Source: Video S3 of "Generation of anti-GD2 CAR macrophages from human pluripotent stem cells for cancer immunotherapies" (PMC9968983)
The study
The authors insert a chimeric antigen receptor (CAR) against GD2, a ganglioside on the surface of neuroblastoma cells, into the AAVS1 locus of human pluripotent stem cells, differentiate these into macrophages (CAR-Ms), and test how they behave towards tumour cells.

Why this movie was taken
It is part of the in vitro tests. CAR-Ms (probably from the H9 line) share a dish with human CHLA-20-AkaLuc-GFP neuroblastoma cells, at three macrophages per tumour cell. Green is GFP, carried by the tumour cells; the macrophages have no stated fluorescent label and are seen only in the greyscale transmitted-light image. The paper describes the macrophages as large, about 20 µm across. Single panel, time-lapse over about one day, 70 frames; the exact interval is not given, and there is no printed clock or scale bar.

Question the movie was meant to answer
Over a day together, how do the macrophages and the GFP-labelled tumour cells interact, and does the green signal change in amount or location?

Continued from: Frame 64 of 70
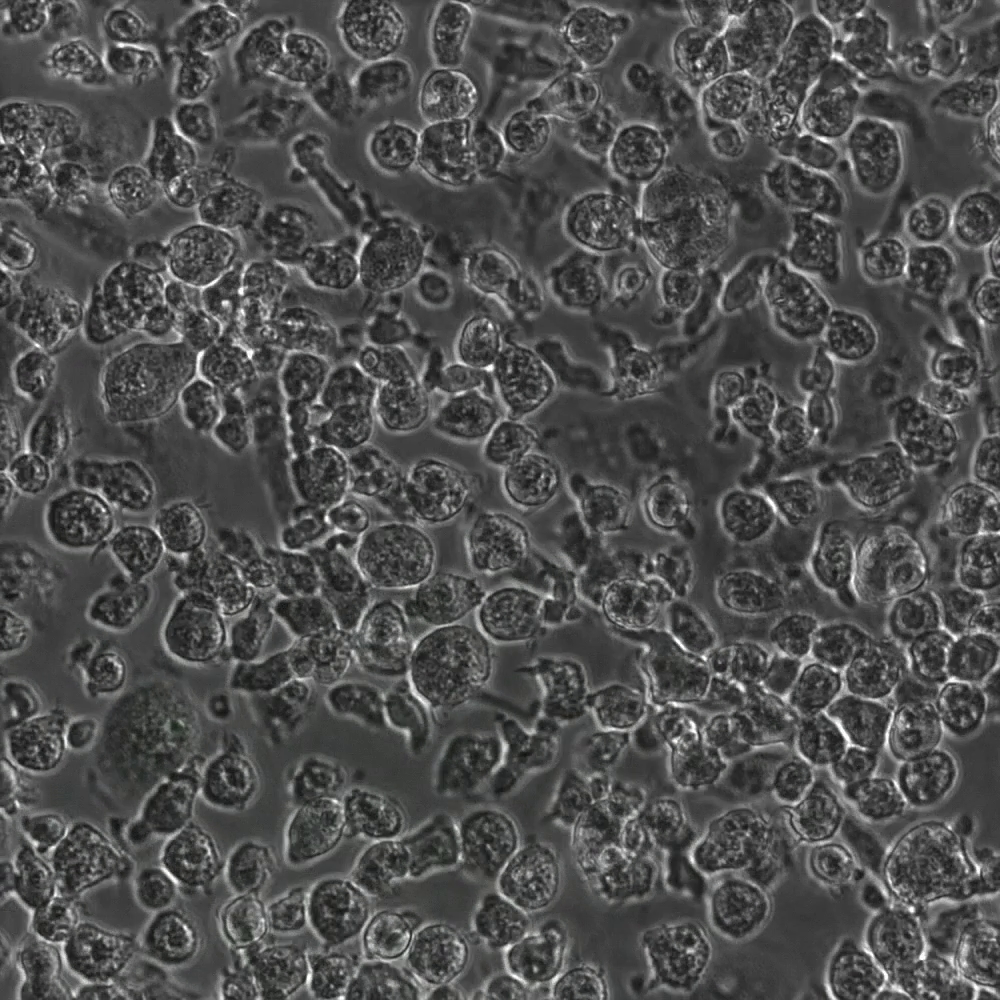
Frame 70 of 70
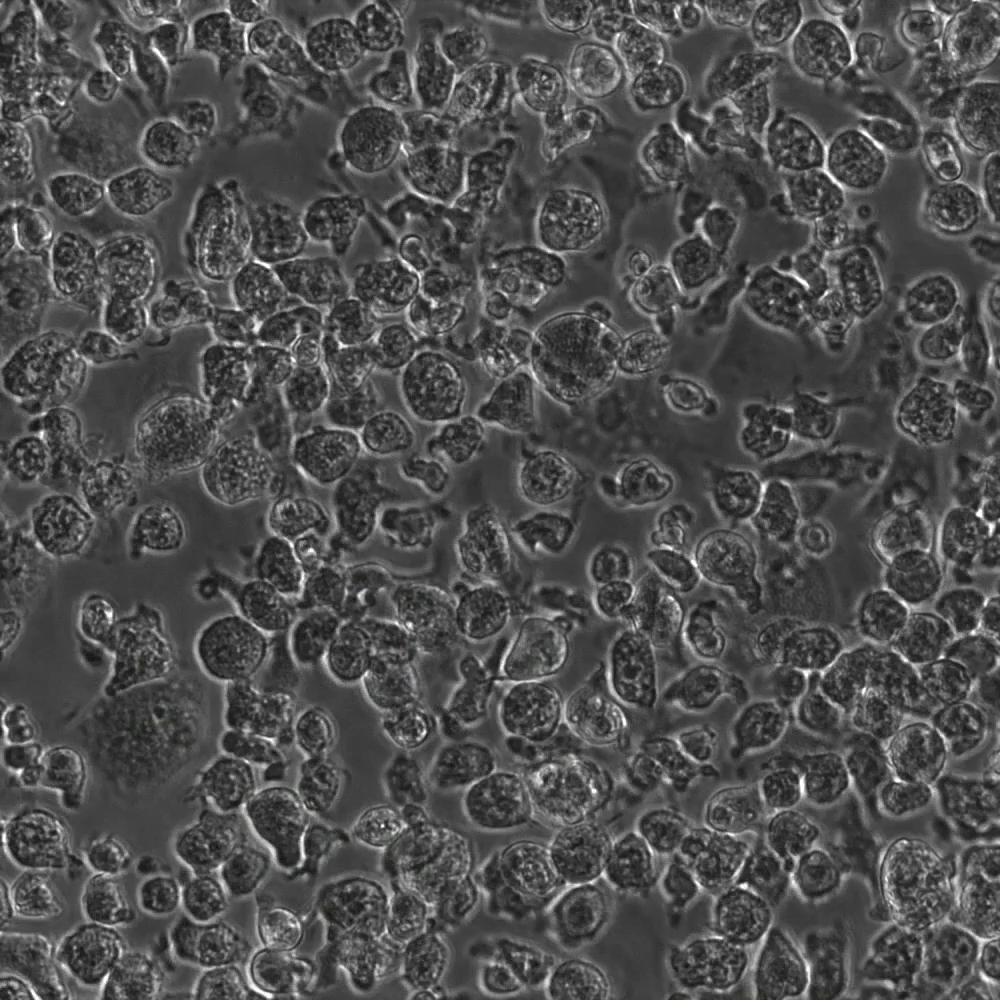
The co-culture ends with abundant macrophages and no distinct GFP-bearing tumour body, and this last interval (probably about two hours) brings no visible captures. A brief focus shift shows that the culture is layered: beneath the rounded cells lie flat, granular and spindle-shaped cells with long processes, probably macrophages spread on the dish, though tumour cells that have lost GFP remain possible. I therefore undercounted the adherent cells when I described only a few. No bright GFP stands out at that depth either, so strongly labelled tumour cells are probably not hiding below the plane. Nearly the whole field is at the bottom of the display range, however, so weakly labelled remnants would not show.

The rounded cells change neighbours extensively between frames, which fits loose attachment and drift plus some crawling. The broad, flat cell holds its place, and its granular GFP-channel signal sinks to the display limit.

Over the day, GFP went from free bodies to cell-associated patches to almost nothing. The wild-type movie ends with large, bright tumour cells although its haze vanishes earlier, so general fading does not explain the loss here. CAR-driven attack with uptake and digestion explains it best, but one field per condition, cells leaving the field and killing without engulfment limit that reading.

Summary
Anti-GD2 CAR macrophages are expected to recognise GD2 on neuroblastoma cells, engulf whole cells or bites of them (CAR macrophages aimed at CD19 mostly took bites [PMC6008046]) and digest them in acidifying phagosomes, so tumour GFP should move into macrophages and fade. Times assume about 20 minutes per frame. At the start, GFP was in small free spheres and in patches within or over larger granular cells. Most free spheres were gone within the first hour or so. Distinct GFP bodies fell from about 27 (frame 1) to 13 (frame 10, 3 h), 7 (frame 19, 6 h), 2 (frame 28, 9 h) and 1 (frame 37, 12 h). A very large granular cell carried a GFP patch from about frame 3, compacted it near frame 9, and lost it by about frame 26, the best evidence of carried cargo. One remnant stayed over a thin, spread cell and faded gradually until about 17 h (frame 50). Weak, brief signals followed, and none was distinct at the end. Macrophage-like cells stayed abundant, rounded ones changing neighbours above flatter, adherent cells.

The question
The movie answers most of it. GFP clearly falls and changes location, from free bodies to granular cells to nothing distinct. The wild-type movie, at similar starting brightness, begins with about 31 GFP bodies; they spread and brighten, and about 14 large ones or clumps remain at the end, with total GFP above its starting level. Its background haze vanishes sooner than here, so general fading of the channel cannot explain the loss with CAR macrophages. Comparison of the two movies supports a CAR contribution, and co-movement in one cell supports phagocytosis. However, I never saw a complete sequence of contact, engulfment and fading in one identified cell. Dead remnants make no new GFP and may bleach, some carriers left the field, late weak signals fall below the display range, and killing without engulfment would look similar. Each condition is one field, so replicates and tumour-only wells are needed.

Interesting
1. The two dishes already differ at frame 1: the number of GFP bodies is similar, but the wild-type dish has about twice the GFP area and includes spread tumour cells, which are largely missing here. Attack before filming or uneven plating could explain this. I am fairly sure of the difference, unsure of the cause. Filming from the moment of mixing, with a second, acid-stable tumour label, would test it.

2. A broad, flat granular cell stays near one place from about frame 6 and holds a compact GFP-channel spot, clear from about frame 40, that keeps its contrast until about frame 58 and then sinks towards the display limit. GFP is quenched in acidic lysosomes [PMC11864615], so such stability favours autofluorescence over cargo, with low to moderate confidence. Lysosome dye, anti-GFP staining and macrophages cultured alone would separate these.

3. Some macrophage-like cells far exceed their neighbours, as in frames 1, 55 and 70. The wild-type movie has them too, so they do not need CAR-driven feeding. They could be fused macrophages, heavily fed cells or tight aggregates. I am confident of the size, not the origin. Membrane and nuclear labels, plus mixing two differently labelled macrophage populations, would test fusion.

